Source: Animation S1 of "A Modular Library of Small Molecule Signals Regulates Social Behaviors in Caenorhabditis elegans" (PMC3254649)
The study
The authors look for small molecules that C. elegans worms release and test how these affect the behaviour of other worms, including on agar plates with a compound mixed evenly into the agar.

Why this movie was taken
It is the control for a plate assay. Wild-type N2 hermaphrodites (the common laboratory strain) were placed on a lawn of E. coli OP50 bacteria on standard NGM agar and left at 20°C for 3 h. Control agar received only a matching small amount of ethanol, the solvent, and no test compound. A companion movie shows plates with a test compound. Single grey-scale view, no fluorescent marker; worms appear dark. The assay used 20 or about 120 worms per 5 cm plate; the caption does not say which, but the number visible suggests the higher density. The caption gives 18 frames, one every 10 min over 3 h; this file has about 8, so the exact time of each frame is uncertain. No clock or scale bar.

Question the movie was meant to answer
How are untreated worms distributed on the plate and relative to each other, and does this change over time?

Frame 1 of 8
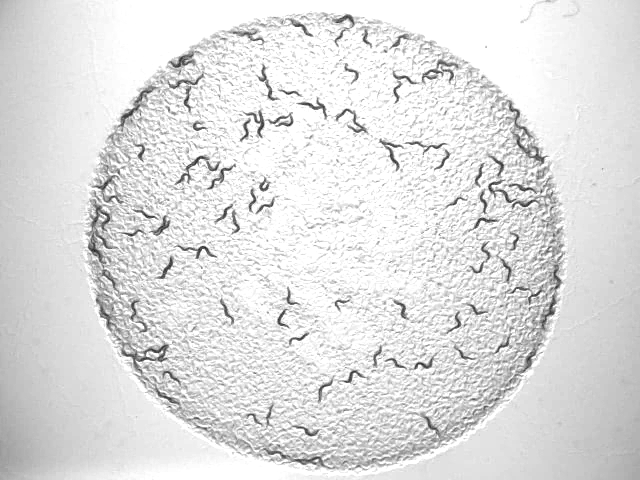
Roughly a hundred *C. elegans* hermaphrodites share a lawn of E. coli, their food, and essentially all of them are on it, as expected of animals that stay where they can feed. Each worm crawls by passing bends along its body wall muscle, and the curved, S-shaped postures here fit that, although a single frame cannot show speed. Faint wavy tracks on the bare agar, with no worm on them, suggest that some animals had already crossed the border.

From other work, N2 worms are mostly solitary feeders. Their high-activity form of the neuropeptide receptor NPR-1 damps the RMG hub neurons, which receive input from oxygen sensors such as URX and from pheromone-sensing neurons such as ASK. Worms also release ascarosides, small molecules that can attract or repel others depending on structure, dose and circuit state. With only ethanol in the agar, this plate shows the baseline against which an added compound can be judged; the worms' own secretions are still present.

The worms are dispersed but not uniform. Many lie singly, some touch in twos to fours, and strings of worms follow the lawn border, while the centre is sparse. Thicker bacteria probably favour the border; tracked worms also prefer the edge, where bacterial density is highest (PMC10752585). Lower oxygen there is a weaker explanation in N2, whose NPR-1 blunts responses to oxygen on food (PMC6224195). The sparse centre may reflect where worms were placed. Brief contacts can arise from crowding alone, so only persistent or growing clumps would suggest attraction.

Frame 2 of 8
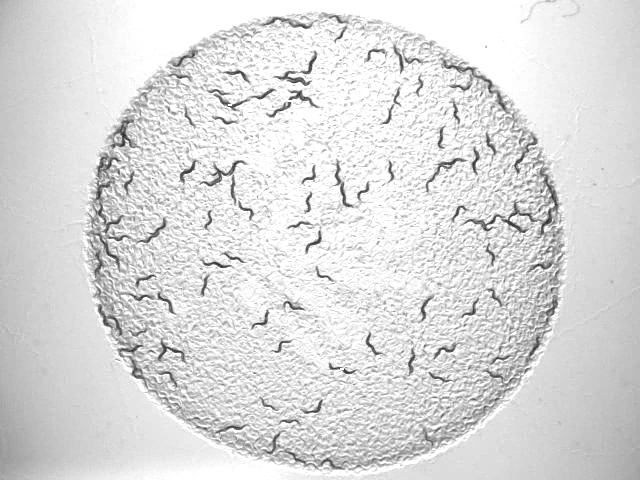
The worms keep moving through their food without massing into one aggregate. Almost every animal has a new position or posture, and most small contacts have been replaced. The new groups are somewhat larger: up to about five worms touch in a chain near the right border, close to where several lay before, and others touch in the upper lawn. Individuals cannot be matched across a gap this long, so the right-hand group could be the same animals staying together or new visitors to the same food. A few groups of this size do not need attraction, because crowding on a shared lawn also produces contacts. High NPR-1 activity would predict loose, short-lived groups in N2, although this movie does not test the receptor.

The core of the lawn, nearly empty before, now holds about eight worms, close to its share if they were spread evenly. The centre is therefore not strongly avoided, and its earlier sparseness more likely reflected placement or chance. Worms still line the border, so that preference persists, probably through thicker bacteria.

No worms are evident on the bare agar. From other work, fed worms alternate between roaming and slow dwelling, and most encounters with the food edge end with the worm staying on the lawn (PMC10752585). Roaming probably drives this mixing, while the food keeps them there.

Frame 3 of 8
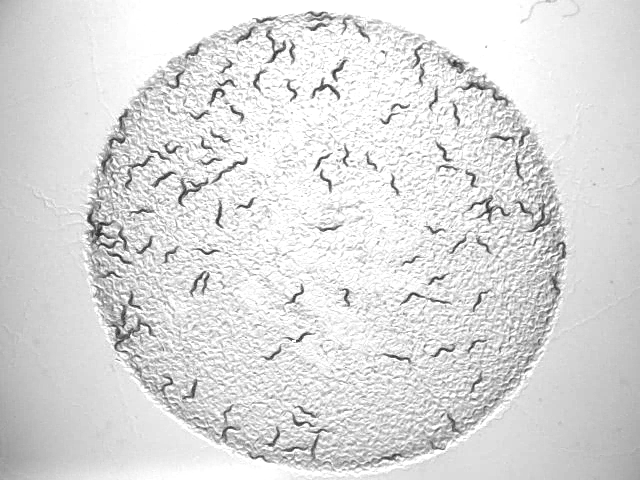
The worms are still mixing, and the groups remain loose. The group in the upper middle has loosened, while more animals now lie singly or in short chains in the left part of the lawn. Such drifting local density is what independent roaming would produce. One worm there is bent into a hook, possibly a reorienting turn, though a still cannot confirm it.

Small tangles now sit along the left border, and worms are again in contact near the right border, about where several touched before. Denser food at the border could bring solitary feeders together by slowing each one there. Weak attraction is not excluded, but it should make these groups grow or endure.

A new track has been pressed into the bare agar beside the left border, with no worm on it. It is a pair of wavy lines that cross each other and run out from the lawn, so one worm probably left the food and came back nearly along its own path, although two separate passes would look alike. This is the first clear trace of an excursion made during the series. In tracked worms, most trips off food last only 1 to 2 min before re-entry (PMC10752585), so a visit between frames would leave just such a trail. The border can thus be crossed, and food probably draws the worm back.

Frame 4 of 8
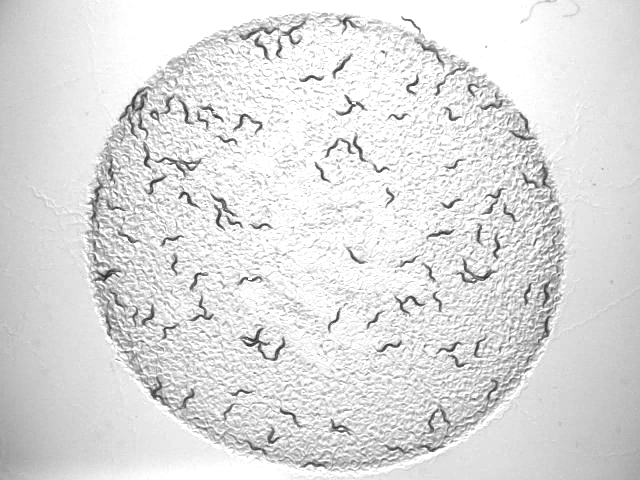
The contacts remain temporary. The tangles on the left border that might have been the start of clumps have mostly come apart, and the knot near the right border has loosened. New contacts have formed elsewhere: about half a dozen worms bunch at the top rim, several more at the upper-left border, and four or five touch in the lower-left interior. These groups are about the size of earlier ones, so groups form and dissolve at a similar scale. This weakens the case for lasting attraction and fits solitary feeders that slow or meet by chance, although a weak, brief attraction remains possible.

One worm at the upper-right edge now lies largely beyond the bacteria, the first animal caught crossing the border rather than inferred from its track. Whether it is leaving or returning cannot be told. In other work, sensing the loss of food prompts reversals and turns that bring worms back. A small loop near the upper-left group may be a worm in a sharp, omega-like turn, which reorients crawling.

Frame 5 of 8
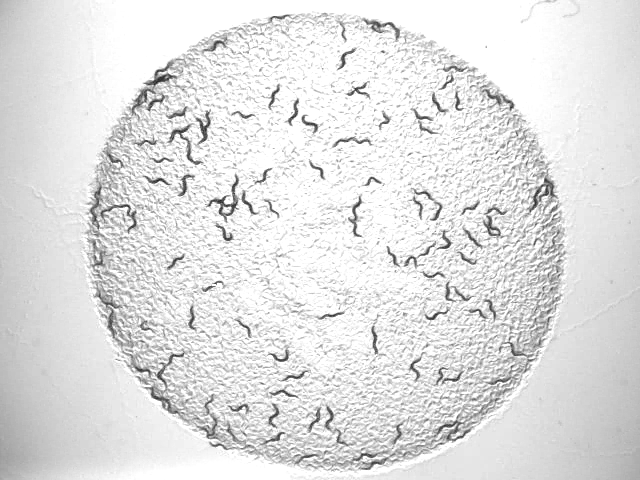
The population is still mixing without growing clumps, although two sites stay in use. The small group in the lower-left interior has dispersed, and worms now lie loosely scattered through the right interior, mostly not touching. The upper-left border, however, again holds several overlapping worms, slightly farther along the edge, and a tangle of about three or four lies in the left interior, near where worms were close together before. Whether these are the same animals cannot be told.

This tempers the earlier reading that contacts form and dissolve in new places. Repeated use of a site could mean weak, brief attraction, but a local feature such as thicker bacteria could also slow successive visitors there, and at the border that seems likelier. The interior tangle has at most one or two more worms than the contacts there before, too little to show recruitment, and across the interior worms are no more crowded than bodies placed at random would be.

The worm beyond the upper-right edge is no longer outside, and none is evident on the visible bare agar. It probably re-entered the lawn, as most worms do within minutes (PMC10752585), but only a narrow strip of agar is in view there, so it could also have moved out of sight.

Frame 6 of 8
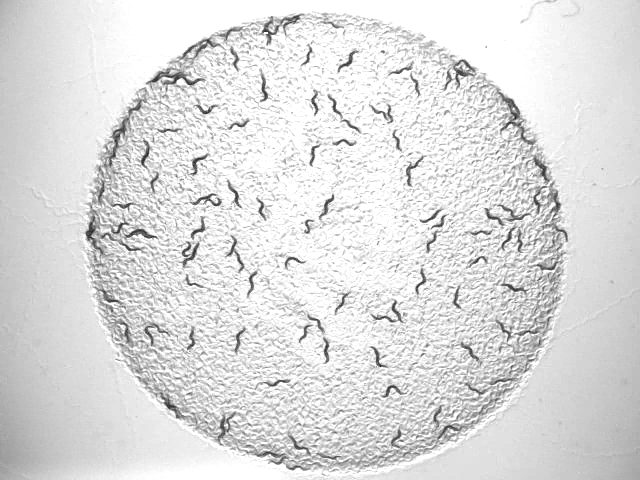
The interior worms have spread out, which weakens the case that the left-interior tangle was held together by attraction. That tangle is gone, and worms there now lie mostly singly, with a few pairs touching; nowhere in the interior do three or more lie in one mass. More animals also lie across the middle, with gaps of about a body length or more. Independent roaming would separate worms this way, although mild mutual avoidance could too, and these frames cannot tell them apart.

The border behaves differently. Worms still overlap at the upper-left edge, and others now line the top and upper-right edges, with a small knot at the upper right, while the lower-left edge holds fewer than before. Because occupancy shifts around the rim, no single thick patch of bacteria explains it. More likely the whole rim slows or guides worms, probably through denser food and turning at the food edge. These worms are strung along the edge rather than massed into one clump. One worm at the right edge arches partly over the border with the rest of its body still on the food, probably probing the edge as tracked worms do when they poke the head out and return (PMC10752585). None is evident fully outside.

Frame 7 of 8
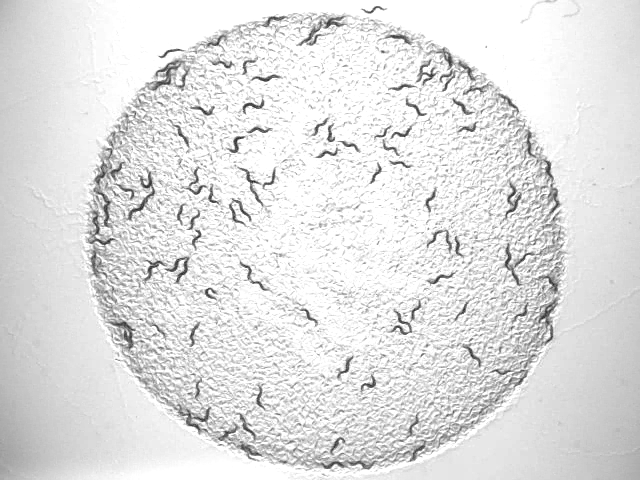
The worms have drifted back into loose neighbourhoods, so the wide spacing of the last frame was temporary and gives little support to mutual avoidance. In the left interior many animals now lie within a body length of one another, in pairs and short chains, and several gather just inside the upper-right rim. Most remain separate or touch only along part of their bodies, so this is local crowding rather than a compact clump. Independent roaming with slowing in denser food could produce it, though weak attraction remains possible.

The middle has emptied again. That makes my earlier explanation of initial placement or chance less sufficient: thinner bacteria there probably let worms cross without lingering.

Two worms now lie on bare agar just beyond the top and upper-left edges, showing that the border is crossable. Nearly all the others remain on food, so this is probably brief exploration rather than the start of dispersal, though their direction is unknown.

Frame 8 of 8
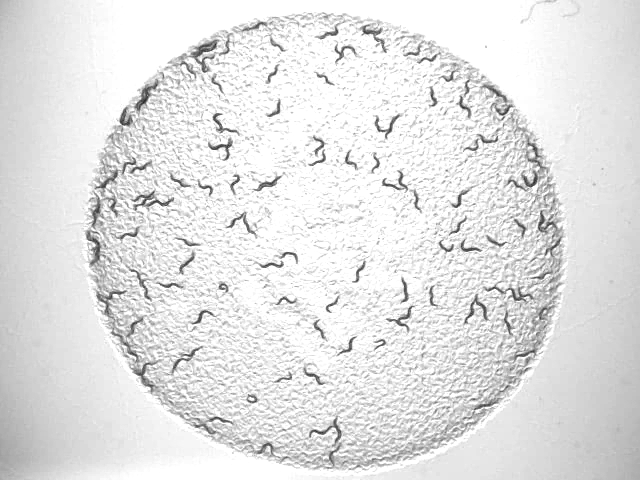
The worms are again dispersed through their food in singles and small contacts, but this last image was probably taken before the first one, so it shows an early state and not the outcome. The out-and-back track pressed into the agar beside the left border, present from the third frame to the seventh, is absent. The fine relief that crawling worms churn into the bacteria also resembles the first frame most and the seventh least. Neither a track nor churned bacteria would be expected to revert like this.

Read that way, the worms already favoured the rim early on. Overlapping animals lie in separate bunches along the upper-left edge, which fits slowing or guidance at the border better than one clump recruiting members, though weak attraction is not excluded. Pairs and triplets touch in the interior, several animals lie in the lower middle, and the core is sparse but not empty, as in most of the series. Two worms are tightly coiled, probably in sharp reorienting turns.

The absence of worms on bare agar here says nothing about the fate of the two seen outside in the seventh frame, the latest state recorded. Taken in the likely order, the frames show untreated N2 redistributing without progressive aggregation or dispersal, the baseline for judging a test compound.

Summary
Untreated N2 hermaphrodites crawl through their bacterial food by passing bends along the body wall muscle, meeting and parting without visible lasting cohesion. From other work, high NPR-1 activity damps the RMG circuit and keeps this strain mostly solitary; this movie does not test that. Frame 8 was probably recorded before frame 1: a track pressed into the agar by frame 3 is absent from it, and its bacterial relief matches frame 1 best. The latest state is then frame 7. The relief changes between frames about as much as, or less than, it does in 10 min on the companion plate, so the series probably spans nearer one hour than 3 h.

Early on (frames 8 and 1), worms lay singly, in small contacts and along the lawn border. In frame 2 about eight worms crossed the core and contact groups reached about five. By frame 3 tangles had formed at the left border and a worm had probably made an excursion, leaving a double track; by frame 4 most tangles had come apart. A left-interior tangle appeared in frame 5 and was gone in frame 6, when interior worms were widely spaced. In frame 7 neighbours drew closer and the core was almost empty. The rim stayed occupied, probably because denser food and turning at the edge slow or guide worms. Few worms were outside the lawn (one in frame 4, two in frame 7). The frame 4 worm was not seen outside in frame 5, so it probably returned, though little bare agar is in view; the fate of the frame 7 worms is not recorded.

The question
Untreated worms are dispersed over the food, mostly single or in small contacts, with extra occupancy along the rim and few in the core. Inside the rim, about 72 to 78 worm-equivalents were present in every frame, and they were never more crowded than bodies placed at random. The largest inner contacts held about two to five worms with no upward trend. Local density shifts, but I see no progressive clumping or dispersal.

The movie answers the distribution question clearly, but only partly resolves the interactions. With long gaps, individuals cannot be followed, so weak attraction, mild avoidance and independent roaming remain hard to separate, especially at the upper-left rim, which the crowding measure does not cover. On the companion plate with the indole ascaroside icas#3, worm signal at the rim rises about threefold, interior numbers fall by roughly half and many worms appear outside, unlike here. That is one plate of each kind, and the companion probably covers a longer time and starts with more worms in the interior.

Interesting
1. Worms overlap repeatedly at the upper-left rim (frames 4 to 8). Thick food or weak attraction could hold successive visitors there; low oxygen is less likely in N2, which responds weakly to it on food (PMC6224195). The recurrence is clear, but the cause is uncertain. Tracking individuals on uniform, thin-edged lawns, at different oxygen levels and with single worms, would separate these.

2. The core stays sparse in most frames while worms cross the surrounding interior; only frame 2 comes close to an even share, and frame 7 is almost empty. Thinner bacteria may let worms pass without dwelling. I am fairly sure of the pattern but not of the cause. Measuring bacterial density with fluorescent OP50, alongside worm speed, would test it.

3. Two worms are tightly coiled in frame 8, probably early in the experiment. They could be in omega turns or the related deep delta turns (PMC5030097), in a longer-lasting coiled state, or still reacting to transfer. The postures are clear, but their meaning is not. Video at several frames per second would show whether the coils open into a new heading, and counting them on control and compound plates would show whether turning changes.

